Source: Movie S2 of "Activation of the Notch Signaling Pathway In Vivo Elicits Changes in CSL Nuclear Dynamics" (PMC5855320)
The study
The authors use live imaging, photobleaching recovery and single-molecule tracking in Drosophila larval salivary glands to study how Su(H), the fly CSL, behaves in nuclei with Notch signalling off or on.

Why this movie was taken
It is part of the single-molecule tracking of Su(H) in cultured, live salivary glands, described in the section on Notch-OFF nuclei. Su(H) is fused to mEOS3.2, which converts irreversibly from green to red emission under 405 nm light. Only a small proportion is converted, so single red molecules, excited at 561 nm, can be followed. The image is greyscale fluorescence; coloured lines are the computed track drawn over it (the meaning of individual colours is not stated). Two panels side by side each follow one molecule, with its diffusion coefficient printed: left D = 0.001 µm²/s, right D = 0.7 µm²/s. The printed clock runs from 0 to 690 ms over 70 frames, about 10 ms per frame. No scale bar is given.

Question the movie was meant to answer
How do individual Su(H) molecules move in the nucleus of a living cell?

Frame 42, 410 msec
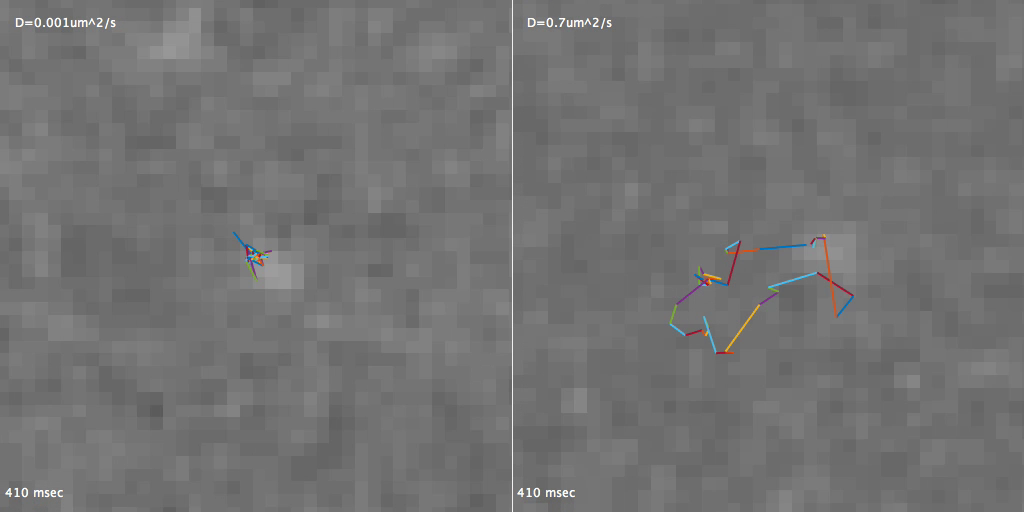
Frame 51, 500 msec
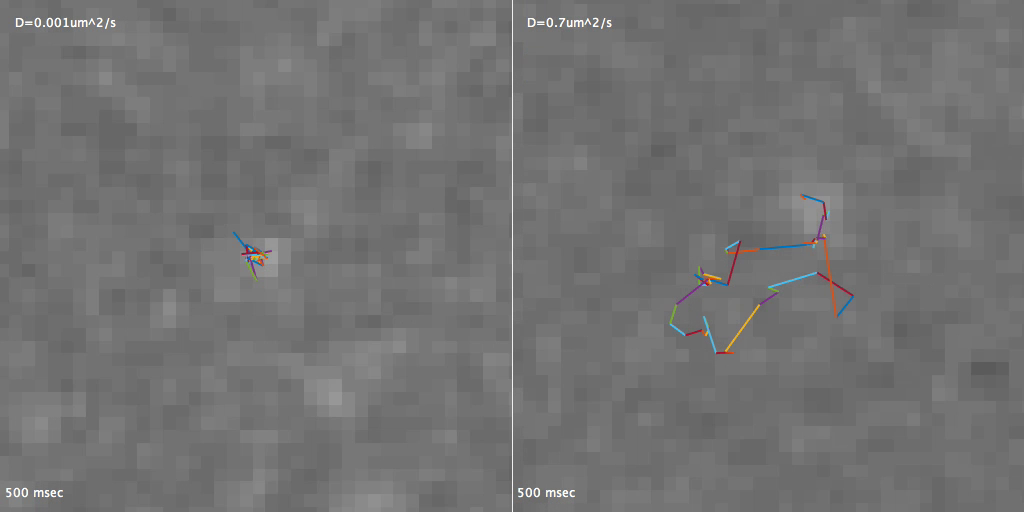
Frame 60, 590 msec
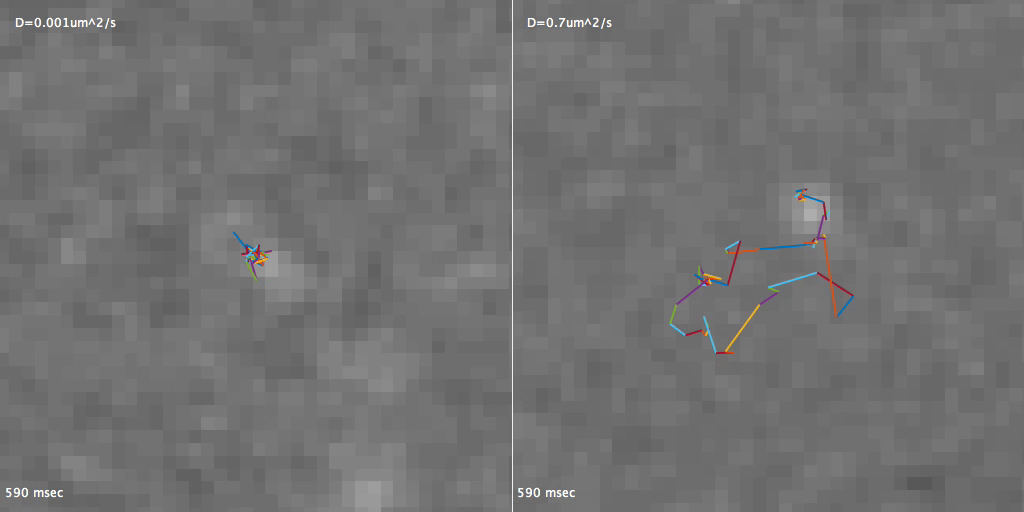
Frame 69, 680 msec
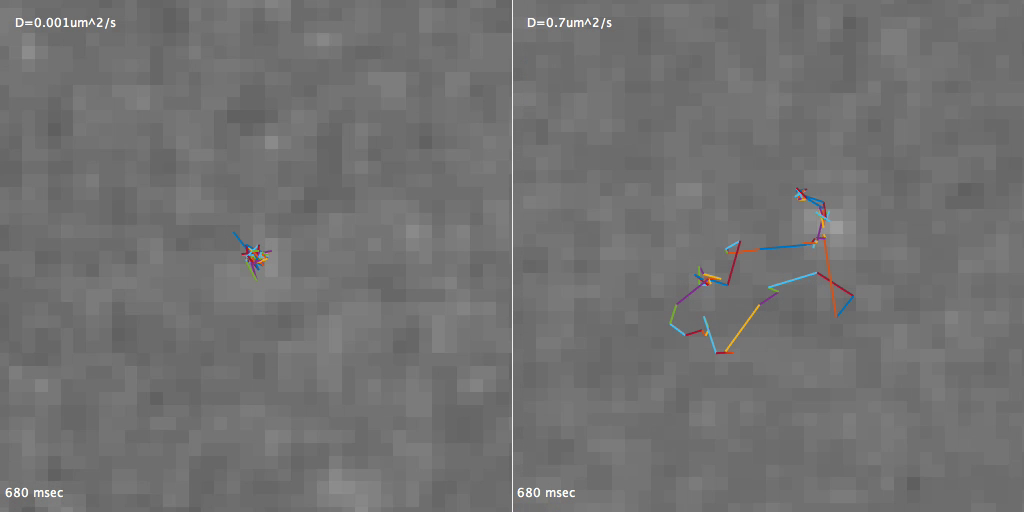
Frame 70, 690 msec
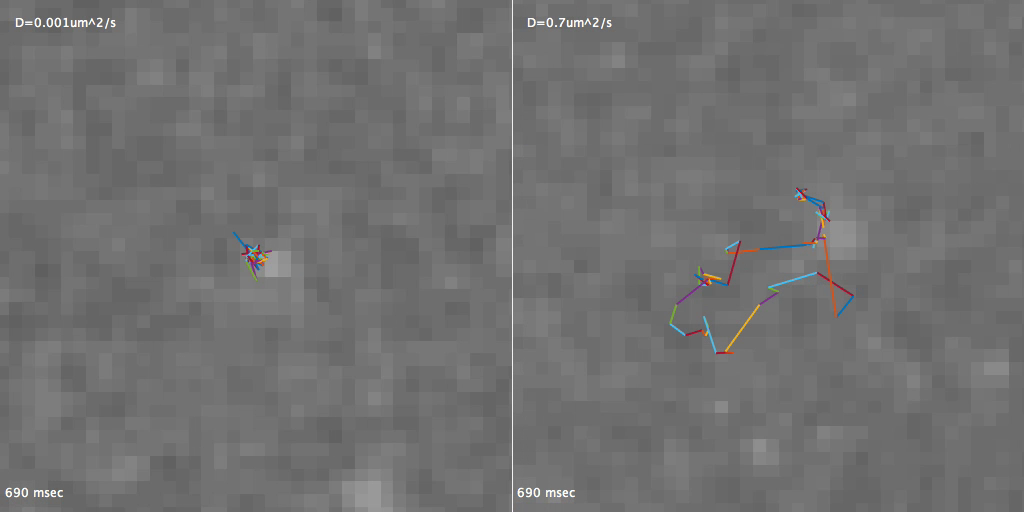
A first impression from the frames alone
A mobile Su(H) molecule is held for about 130 ms and then moves again. Seen: from about 500 to 630 ms the spot stays in one place and the track adds only tiny reversing steps, with scatter like the slow molecule's. By 640 ms it has moved off. Inference: free diffusion at the printed 0.7 µm²/s should have carried it about 0.6 µm in that time, so chance is a poor explanation. One Su(H) probably switches between mobile and held states, and the single coefficient averages them. Holding by chromatin is the likeliest cause. Trapping in a small pocket is the main alternative. This hold does not depend on the doubtful link at about 360 ms.

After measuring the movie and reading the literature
Wandering Su(H) molecule pauses, then hops 0.2 µm
In one of one mobile tracks shown, a gene-control protein in a fly nucleus stays in one spot for about 130 milliseconds and then shifts about 0.2 µm, a pause of the kind the authors already measured in many tracks and drew for this same molecule.

What cannot be tested comes first. There is one mobile track, with no DNA-binding mutant and no free mEOS3.2 control, so the cause of the pause is open.

The pause itself is real. I fitted the spot in every frame, independently of the drawn line. From frame 51 to 64 it stays within 0.04 µm, about the localisation error, in both the fit and the drawn track. Walks with the printed coefficient of 0.7 µm²/s, simulated with blur and error, never paused so tightly in 20,000 trials. Two states describe the track far better than one, also when only frames 1-36, before the doubtful link, are used. The single printed coefficient therefore averages different kinds of motion. Just before the pause the molecule is moving at about 0.5-0.6 µm²/s, so its arrival does not depend on that link.

Some results count against a clean switch. Frames 38-70 alone do not require two states, and shuffling the order of steps gives only p=0.05-0.14. With the paper's printed coefficient for its slowest state, simulated tracks reach this tightness in only 2.7% of cases; with lower bound-state coefficients, 28% do. Fig. S3C shows why a lower one is fair: a true 0.01 is returned as 0.08.

'Then moves again' is not established. The molecule shifts about 0.2 µm and the movie ends six frames later. By my fit it has stopped again; by the drawn track it may be mobile. One emitter, rather than two neighbours, is favoured, because one position is dark when the other is bright.

Brief association with chromatin is the likeliest cause, but a pocket smaller than about 0.05 µm would look the same. Movie S1 has other held spots, with no readable release.

The source paper already contains this. It states that Su(H) passes through at least four states, gives the immobile one a mean of 93 ms and prints the switching probabilities. Its Fig. 2C plots this track with the terminal knot, and Fig. 2D is its kymograph. Simulating its Table S1 rates gives an immobile visit this long in 46% of tracks of this length. A later study of the same factor describes trapping and local binding and unbinding, and the mammalian protein loses bound fraction when DNA binding is impaired.

What is left is one possible hop away and back over 0.2 µm, noticed after the fact and worth counting only in many tracks.

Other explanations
1. One diffusion coefficient plus chance. Against: a check (0 of 20,000 at D 0.25-0.7) and the LR tests. Probability <0.02 for the whole track.
2. Uniform slow motion in frames 38-70 with no distinct hold. For: two states not needed there. Against: this tightness appears in 0.02-1.3% of walks at D=0.108 and in at most 3% of confined walks; at D=0.05 it appears in 0.6-21% depending on the assumed error, but D=0.05 does not fit frames 46-51, where D is about 0.5-0.6. Probability about 0.15.
3. Trapping in a pocket rather than binding. Rg about equals the localisation error, so a pocket under about 0.05 µm would look identical; not tested. About 0.2, within the main reading.
4. Tracker joined two molecules. The 0.64 µm link at frames 37-38 is doubtful; my fit puts the jump one frame earlier, on a faint spot. About 0.2 for that link. The hold and the motion just before it lie after it. For the late hop: brightness at the two places is mutually exclusive (47-50 A 32.7, B 0.9; 51-64 A 2.7, B 39.9; 65-70 A 30.8, B 5.2), which favours one emitter, although two molecules swapping on and off exactly in turn is not excluded.
5. Drift, focus or repeated frames. No repeated frames; hold spots are not dimmer or wider (amplitude 42.6, width 1.48 px; 29.7 and 1.85 px in frames 27-37). A local shift of the chromatin cannot be excluded, as no reference mark is in this panel. <0.05.

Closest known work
PMC5855320 (source; opened): same protein, same molecule plotted, same switching analysis on thousands of tracks, B1 mean 93 ms. Differs only in not singling out this pause. Nothing in the pause is left as new.
PMC10721712 (opened, passages): CSL in salivary glands by vbSPT, bound/trapped and exploratory populations, backwards anisotropy, local binding-unbinding. Population level, 50 ms frames; does not show this A-B-A event.
PMC11787368 (opened, passages): RBPJ residence times in HeLa; bound fraction about 37%, lowered to about 18-23% by DNA-binding mutants. Supports chromatin as holder, in another system.
PMC10954219 (opened, passages): single H2B and steroid-receptor molecules switch between two low-mobility states, over seconds.
PMC4095940 (abstract only): P-TEFb as a local explorer.

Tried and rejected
Finding this molecule in S1 by template match: best correlation 0.56, no match. Automatic tracking of S1: 5,052 fragments, 3,970 of one frame; the one apparent hold-then-release is a spot that vanishes, and the longest track has two neighbouring spots. My earlier statement that the molecule clearly does not regain mobility: withdrawn, as spot fit and drawn track disagree. My earlier statement that fast motion near the hold lies only before the doubtful link: withdrawn, frames 46-51 move at D about 0.5-0.6. Three-state fits of one track: worse by BIC than two.

